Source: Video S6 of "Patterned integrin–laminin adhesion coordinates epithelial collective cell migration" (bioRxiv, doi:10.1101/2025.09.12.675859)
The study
The authors use living zebrafish embryos to test how integrin receptors and laminin α5, a basement membrane component, contribute to the movement of the posterior lateral line primordium. This is a cohesive group of epithelial cells that travels along the trunk under the skin towards the tail. They compare single and combined mutants.

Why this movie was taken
It is a close view of the leading part of the primordium in an embryo lacking both laminin α5 and integrin α6b (label: lama5 -/-; itga6b -/-). Single grayscale panel; leading edge to the right. The marker is not stated for this movie; it is probably cldnb:GFP, a membrane-targeted GFP in lateral line cells that also labels skin, but this is unsure. Red arrows were added by the authors at the front edge. The printed clock (h:min) runs from 00:00 to 01:39, about 3 min per frame if evenly spaced. Scale bar 50 µm. Embryo age at the start is not given.

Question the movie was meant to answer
How do the cells at the front of the primordium behave over time in this double mutant?

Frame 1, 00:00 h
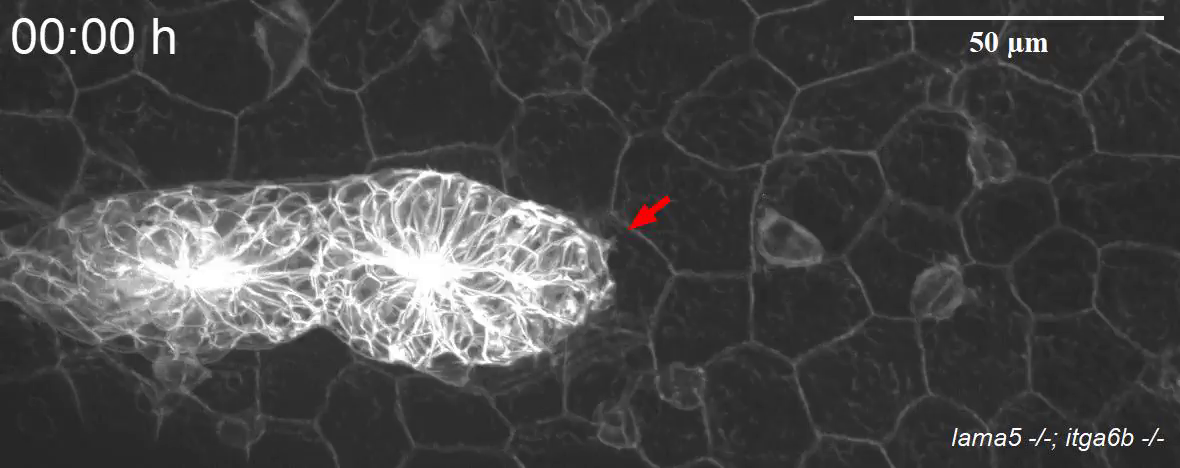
The posterior lateral line primordium is a cohesive epithelial group that normally crawls tailward beneath the skin, leaving clusters behind that become sense organs. In other work, its cells follow Cxcl12a through Cxcr4b, while Cxcr7b at the rear removes the chemokine and so keeps a gradient across the group. Wnt signalling keeps the front cells flatter and progenitor-like, and Fgf signalling drives the cells behind them to constrict apically into rosettes. To move, the cells must also grip what lies around them. Integrins link actin to basement membrane laminins, so losing both laminin α5 and integrin α6b should test that grip, particularly where front cells push out protrusions.

At the start, the tissue is still organised: two rosettes have formed about 40 µm apart, their cell membranes converging on intense centres where the constricted apices crowd together. Epithelial cohesion and apical constriction therefore persist without these two proteins. The front is compact and rather blunt, with only short, ragged membrane projections at its edge near the arrow. The large polygonal cells are overlying skin, with smaller rounded cells, possibly ionocytes, among them; their outlines offer a local reference for movement. One frame cannot show whether the front is advancing, stalled or pulling back.

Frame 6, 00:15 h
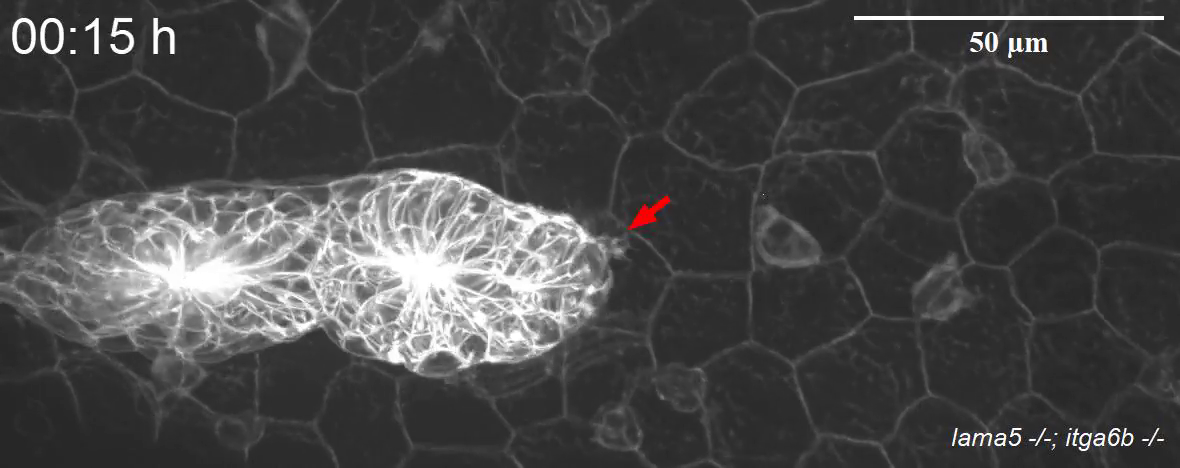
The primordium is barely moving, although its front cells are still protruding. Measured against the skin borders, both rosette centres and the front edge of the cell bodies stay within about 1 µm of where they began. A wild-type primordium, which in other work covers about 0.8 µm per minute (PMC7688310), would have advanced by more than a cell diameter in this time. At 00:03–00:06 small ruffles stand out at two or more places along the blunt front. By 00:09 most have gone, and protrusion is concentrated at the shoulder near the arrow, where a front cell holds out a ragged projection about 3 µm long at 00:15 that its cell body has not followed. Actin-driven extension therefore probably persists, though the membrane signal does not show actin; the projection may grip too weakly to turn actomyosin pulling into traction. Impaired chemokine guidance, or a pause, could look similar over 15 minutes.

Within the front rosette, cell outlines shift while the apices stay gathered, so the tissue is stalled but not inert. On one flank, a marginal cell has become rounder and more sharply outlined; it may be preparing to divide or simply bulging outward, since no division is visible.

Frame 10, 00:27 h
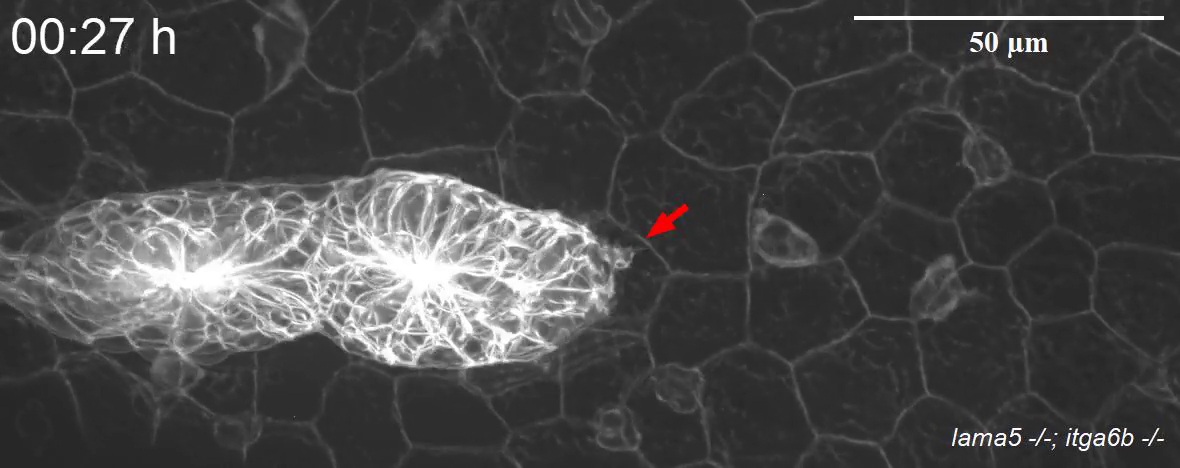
The front cells keep remodelling their protrusion while the primordium stays almost where it was. The leading projection was ragged and fan-like until about 00:18. It became blunter by 00:21, then reached forward again as a curved, finely tapered extension, with its base about 2 µm further along the front edge. A neighbouring stretch of the front, smooth at 00:15, now bears tiny ruffles. The cell bodies have gained at most about 1 µm against the skin borders in 12 minutes, and neither rosette centre has advanced.

Actin assembly therefore seems repeatedly renewed rather than exhausted, and protrusion stays at the leading side, so some front-rear polarity probably survives. This fits weak grip better than a failure to extend, although poor guidance cannot be excluded.

The rounded marginal cell has flattened back into the smooth flank without a clear pair of daughters, so the earlier suggestion of division gains no support.

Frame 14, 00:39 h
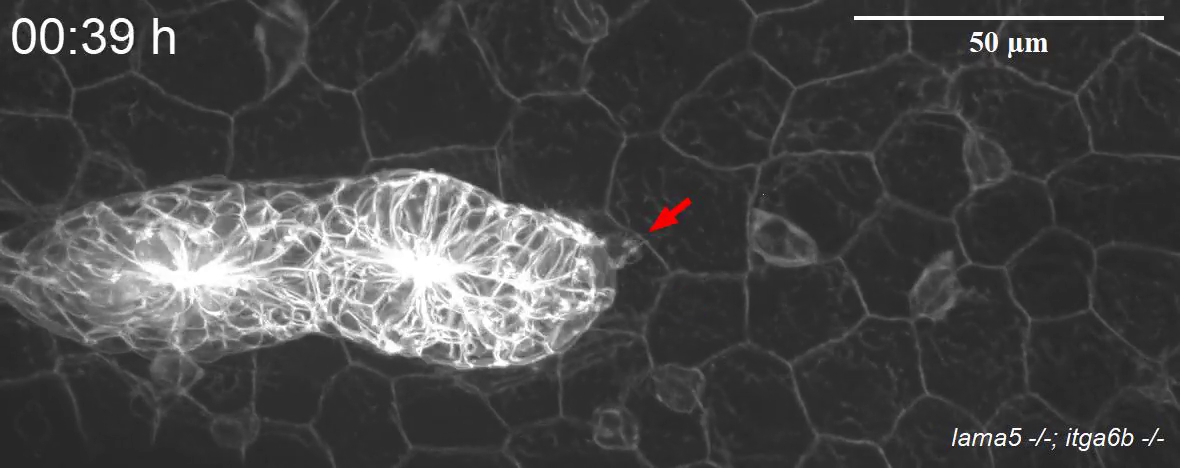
A front cell keeps extending and reshaping its membrane at the same shoulder of the front, now reaching slightly farther than before, but the primordium still does not follow. The projection by the arrow bunches into a blunt, intense clump by 00:30, puts out a fine point by 00:33 and a narrow, uneven extension by 00:36, and by 00:39 is a faint, looped flap about 5 µm beyond the cell bodies. Meanwhile the rest of the front has lost most of its small ruffles and become smooth and rounded. The foremost cell bodies neither gain nor lose measurable ground against the skin borders, and both rosette centres stay within about 1 µm.

Failure to make protrusions therefore looks even less likely as the cause of the stall. The loop could be a thin lamella folding back because it is poorly anchored, as ruffles do in other cells, or a pressure-driven bleb; membrane outlines alone cannot separate these. Inside the front rosette, cell outlines keep rearranging around stable apices, so cohesion and apical constriction hold while traction on the surroundings probably fails.

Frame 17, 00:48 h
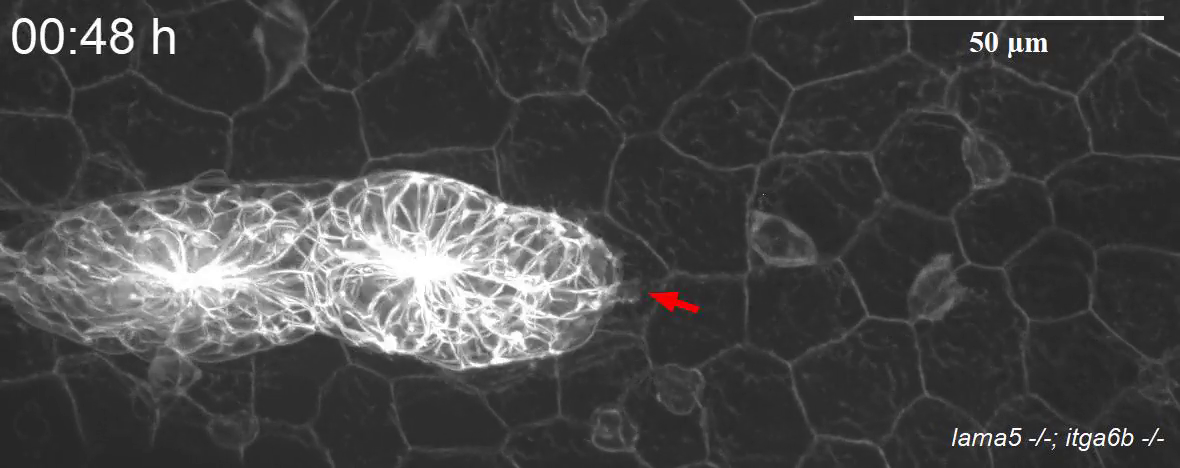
The front of the primordium gives up one protrusion and starts another without converting either into movement. The looped flap breaks into ragged fingers by 00:42, narrows to a stalk with a rounded tip about 4 µm long at 00:45, and is gone by 00:48. As it shrinks, a second projection emerges about 6 µm along the front edge, reaching roughly 4 µm by 00:48. Protrusive activity has therefore shifted site, probably to a neighbouring cell, although overlapping membranes make the owner uncertain.

The membrane came back to the cell rather than the cell moving up to it: the front edge stays within about 1 µm against the skin borders, and the rosette centres hold. That is expected if the tip lacks firm anchorage, so contraction collapses the extension. Normal protrusions also retract, however, so it is the lack of net gain that is informative. The fingered, uneven shape at 00:42 makes a simple pressure-driven bleb less likely, though the rounded tip could still be one or just retracting membrane.

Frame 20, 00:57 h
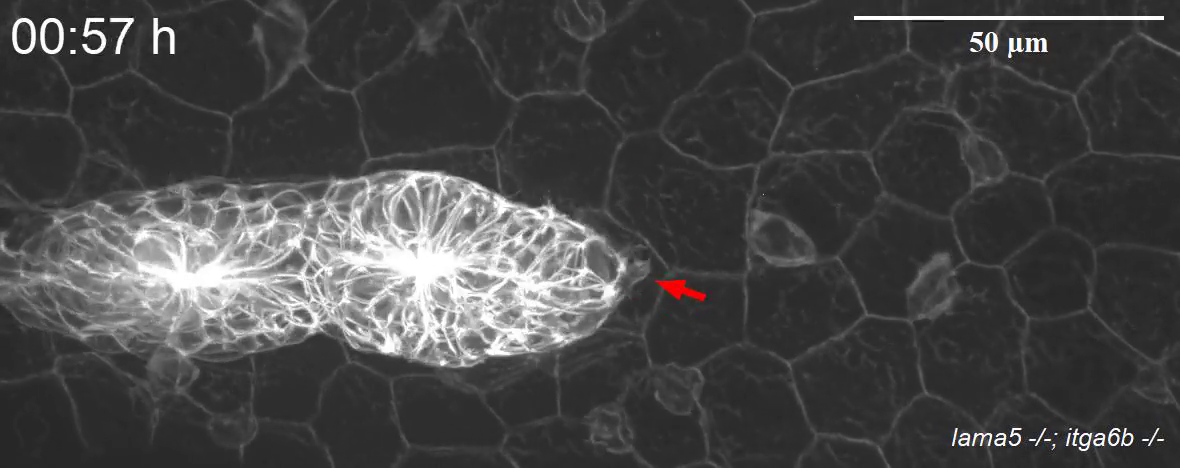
A front cell broadens the second projection into a fan, and the foremost cell bodies creep forward slightly without bringing the primordium with them. The narrow extension of 00:48 has become a thin sheet about 5 µm long and nearly as wide by 00:51, its corners drawn into points. By 00:57 its outer margin is more intense and looks curled, and its attachment has moved a few micrometres along the front. Angular corners and a broad, thin sheet suit an actin-driven lamella better than a bleb; the intense margin may be membrane folding back from weak anchorage. In other work, primordium cells that lose contact with the overlying skin replace lamellipodia with blebs (PMC7688310), so a sheet of this kind suggests that the front cells still have a surface to spread on.

Just behind the fan, cell membranes converge on an intense focus that persists from 00:51, and the blunt front becomes slightly more tapered. Front cells may therefore be pulling on one another locally, though membrane signal cannot report tension. The foremost cell bodies advance by about 1.5–2 µm, but the front rosette centre stays put, so any local pull is not carrying the group tailward.

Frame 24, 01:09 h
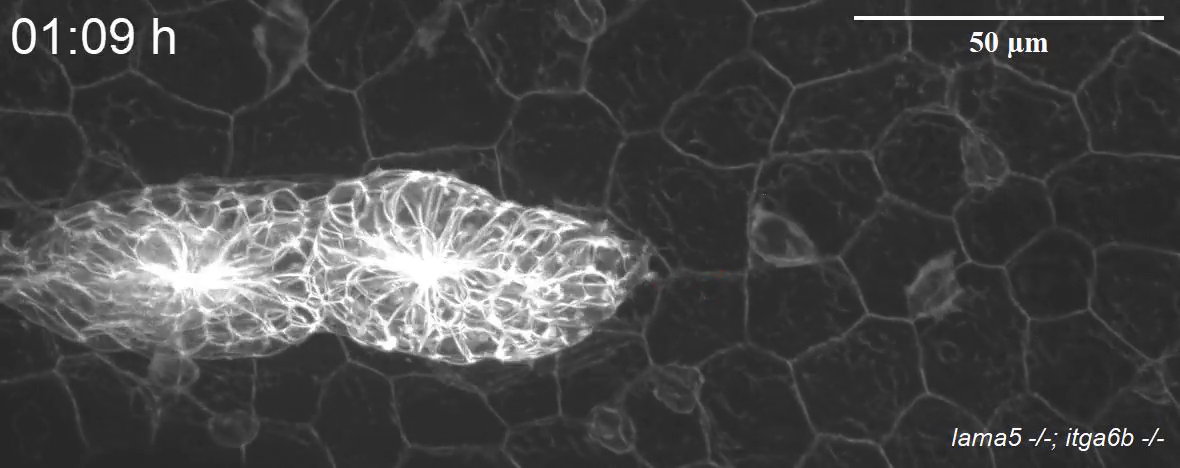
The front cells sustain and broaden their lamella, but the primordium still does not crawl after it. The fan keeps roughly the same reach through 01:06, then reshapes by 01:09 into a ragged margin with a pointed tip about 1 µm farther out. Its base spreads along the front, so that the front looks more tapered. This taper is mostly thin membrane: the foremost cell bodies gain about 1 µm at most against the skin borders, and the front rosette centre stays put.

Small projections also appear on the flank beside the fan by 01:06–01:09, so protrusion probably now involves more than one front cell. The fan has lasted about 18 minutes without collapsing, so it may have some residual hold, perhaps through other integrins or matrix proteins, but too little to carry the group.

The intense membrane focus behind the fan breaks up by 01:03 but does not vanish: membranes converge there again, less densely, at 01:06–01:09, and an intense strand now runs from it into the base of the fan. Local pulling between front cells therefore remains possible, but overlapping or folded membranes would look alike.

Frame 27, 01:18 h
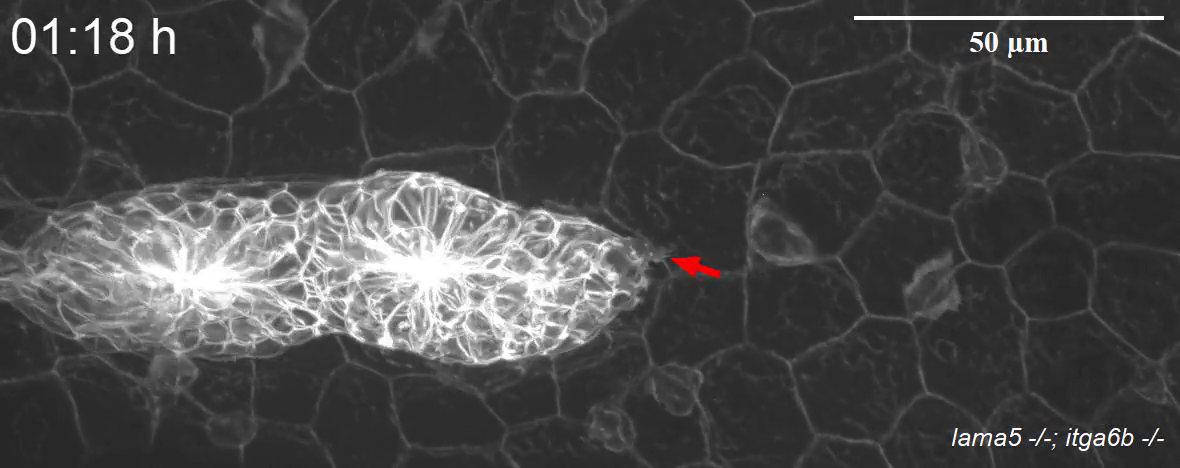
The front cells abandon their long-lived lamella and build another protrusion beside it, repeating the earlier cycle of extension and withdrawal. The fan's pointed tip is gone by 01:12, leaving a short, frayed margin. By 01:15 a thin sheet emerges from the adjacent shoulder of the front, and by 01:18 it forms a ragged finger about 4–5 µm long. Whether the same cell or its neighbour makes it is unclear. Actin assembly has probably been redirected within the leading zone.

This time cell outlines fill some of the space the fan had covered, advancing perhaps 1–2 µm, and small ruffles appear on the other side of the front. That could be slight crawling through residual adhesion, or just front cells changing shape. It is not transmitted rearward: the front rosette centre stays fixed against the skin borders. The fan's loss after about 20 minutes suggests that any hold was temporary, although normal lamellae also turn over.

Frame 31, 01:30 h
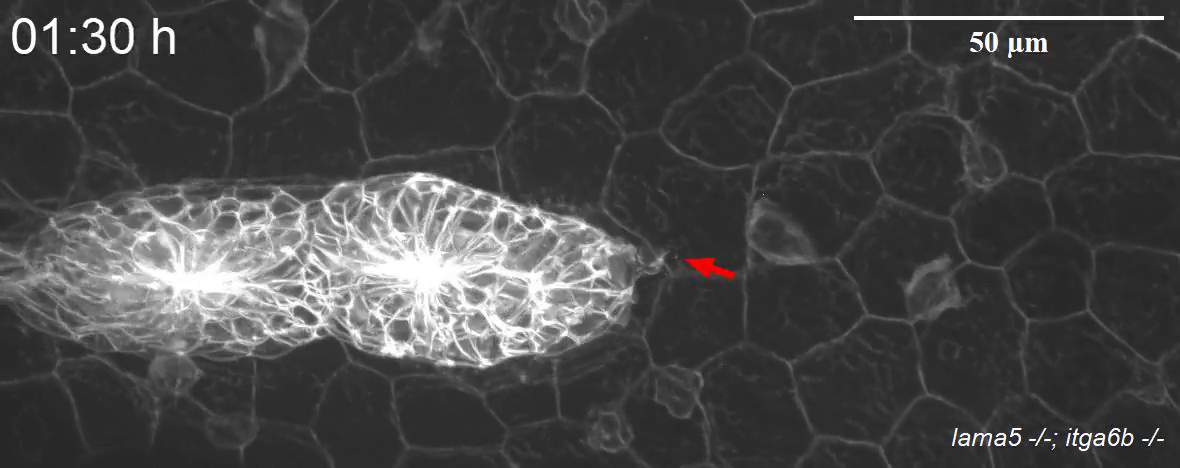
The front cells lose part of the small gain seen at 01:18 while still making protrusions, so that gain was probably more shape change than crawling. The finger shortens by 01:21 and by 01:24 is only a blunt, ragged rim. Meanwhile, about 8–10 µm away on the opposite shoulder of the front, a marginal cell swells outward as a smooth, rounded lobe that reaches about 2–3 µm beyond the earlier margin at 01:24 and has collapsed to a small flap by 01:27. Its rounded outline and quick collapse would suit a bleb or a brief lobe of poorly held membrane. A pointed projection then grows at the original shoulder by 01:27, and by 01:30 it is a thin stalk about 5 µm long with a frayed, hooked tip. The foremost cell bodies settle back by roughly 1–2 µm against the skin borders, and the front rosette centre holds.

Between lobe and stalk, the rounded margin becomes concave from 01:27. Cell edges often bow inward when they contract between points that resist, so the tip may grip briefly while the cell behind pulls; collapse of the lobe alone could also leave a hollow. The tip also moves about 1 µm outward as the stalk narrows, so this is not purely passive stretching of an anchored membrane.

Ahead of the rosette, a cell profile about 9 µm long has opened up by 01:30. It may be rounding for mitosis, or may be an overlapping flat cell. Any grip at the tip remains too weak or brief to move the group.

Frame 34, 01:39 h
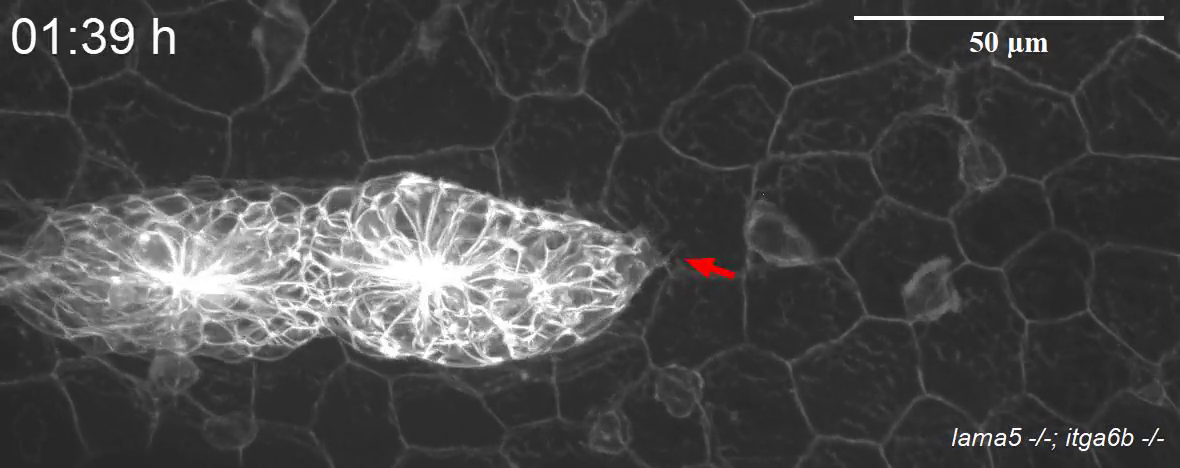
A front cell closes some of the distance to its own protrusion, yet the primordium ends the movie still stalled. The hooked stalk of 01:30 shortens to a small ragged tuft at 01:33 beyond a rounded front, losing the concave margin and so weakening the case for continuous pulling. By 01:36 the front is cone-shaped with a small frayed fan at its point. By 01:39 the foremost cell outlines lie about 2–3 µm farther tailward, while the faint tip has not moved outward. The protrusion therefore shortens at least partly because the cell moves up toward it, unlike the withdrawal at 00:48.

Brief grip by the tip, perhaps through remaining receptors, would explain this, but cell reshaping could too, and the earlier small gain was partly lost. Behind the front, the large cell profile of 01:30 stays open at 01:33 and is crossed by new membranes at 01:36–01:39. That would fit a cell dividing while the tissue is stalled, although overlapping cells could give the same picture.

The front rosette centre stays within about 1 µm. Across 99 minutes, these cells keep protruding, reshaping and holding together without group movement. That supports failed traction, although membrane outlines show neither adhesion nor force, and impaired guidance remains possible.

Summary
The primordium normally crawls tailward as a cohesive epithelium: front cells extend protrusions along a chemokine gradient, integrins grip the matrix, and cell junctions share the pull. In this double mutant, front cells protrude throughout, but the group hardly travels. Small ruffles at several places narrow by 00:09 to one shoulder of the front, which stays active, changing from ragged projection to looped flap (00:39), until it is given up by 00:48. A second site opens at 00:45, broadens into a fan by 00:51–00:57 and is lost by 01:12. A third, beside it, makes a finger (01:18), a stalk (01:30) and a tuft (01:33); a rounded lobe swells and collapses on the opposite shoulder (01:21–01:27). At 01:39 the cell bodies move up toward a shortening tip.

Against the skin borders, the foremost cell bodies end roughly 5–7 µm farther tailward, most of it gained after 00:48, and the blunt front becomes tapered, while both rosette centres stay within about 1–2 µm. The leading region therefore lengthened without carrying the tissue behind it. Cohesion and apical constriction persist, and one cell may divide behind the front (01:30–01:39).

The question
The front cells repeatedly extend, reshape and withdraw ragged projections about 2–5 µm long, mostly at the leading edge, and turn little of this into movement (00:27, 00:39, 00:57, 01:18, 01:30). The front creeps at about 0.06 µm per minute, against about 0.8 known for wild type (PMC7688310). The genotype does not abolish migration from the start: in the same paper's long recordings, double-mutant primordia travel at about half the control speed or less, slow down later and become rounded and blunt, while control fronts stay tapered. One such embryo covered about 0.6 µm per minute early and 0.3 later. This movie therefore shows a stall with protrusion still running.

It answers clearly how these cells behave, but only partly why. Poor traction fits best, although weak guidance remains possible. With no close view of a wild type or single mutant, it cannot show whether protrusion size or lifetime is abnormal, or which loss matters for them.

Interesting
1. The leading region elongates while the rosettes stay fixed. Front cells may retain slight traction that cannot drag the group, or may simply rearrange. The elongation is fairly certain, its cause is not. Tracking single cells and cutting behind the front with a laser would test whether the front pulls.

2. Protrusion is mostly concentrated at one site at a time and hands over between three (about 00:09–00:45, 00:45–01:09, 01:12–01:39). Successive cells may act as temporary leaders, or one cell may shift its active edge. Confidence is moderate, since overlapping membranes hide ownership. Mosaic membrane and actin labels would identify the protruding cells, and a Cxcr4b activity or Cxcl12a gradient reporter would test guidance.

3. Each site stays active for about 25–35 minutes although its protrusion changes shape every few minutes; the fan is the steadiest single form, at about 20 minutes. In other work, primordium cells stripped of skin make rapid blebs instead of lamellipodia and stop migrating (PMC7688310). Broad sheets here suggest that contact with a surface remains and that the missing step lies after extension, perhaps in linking it to the matrix. Confidence is low, with one embryo and 3-minute frames that would miss fast blebs. Imaging talin or paxillin with actin, and removing other integrins, would test this.

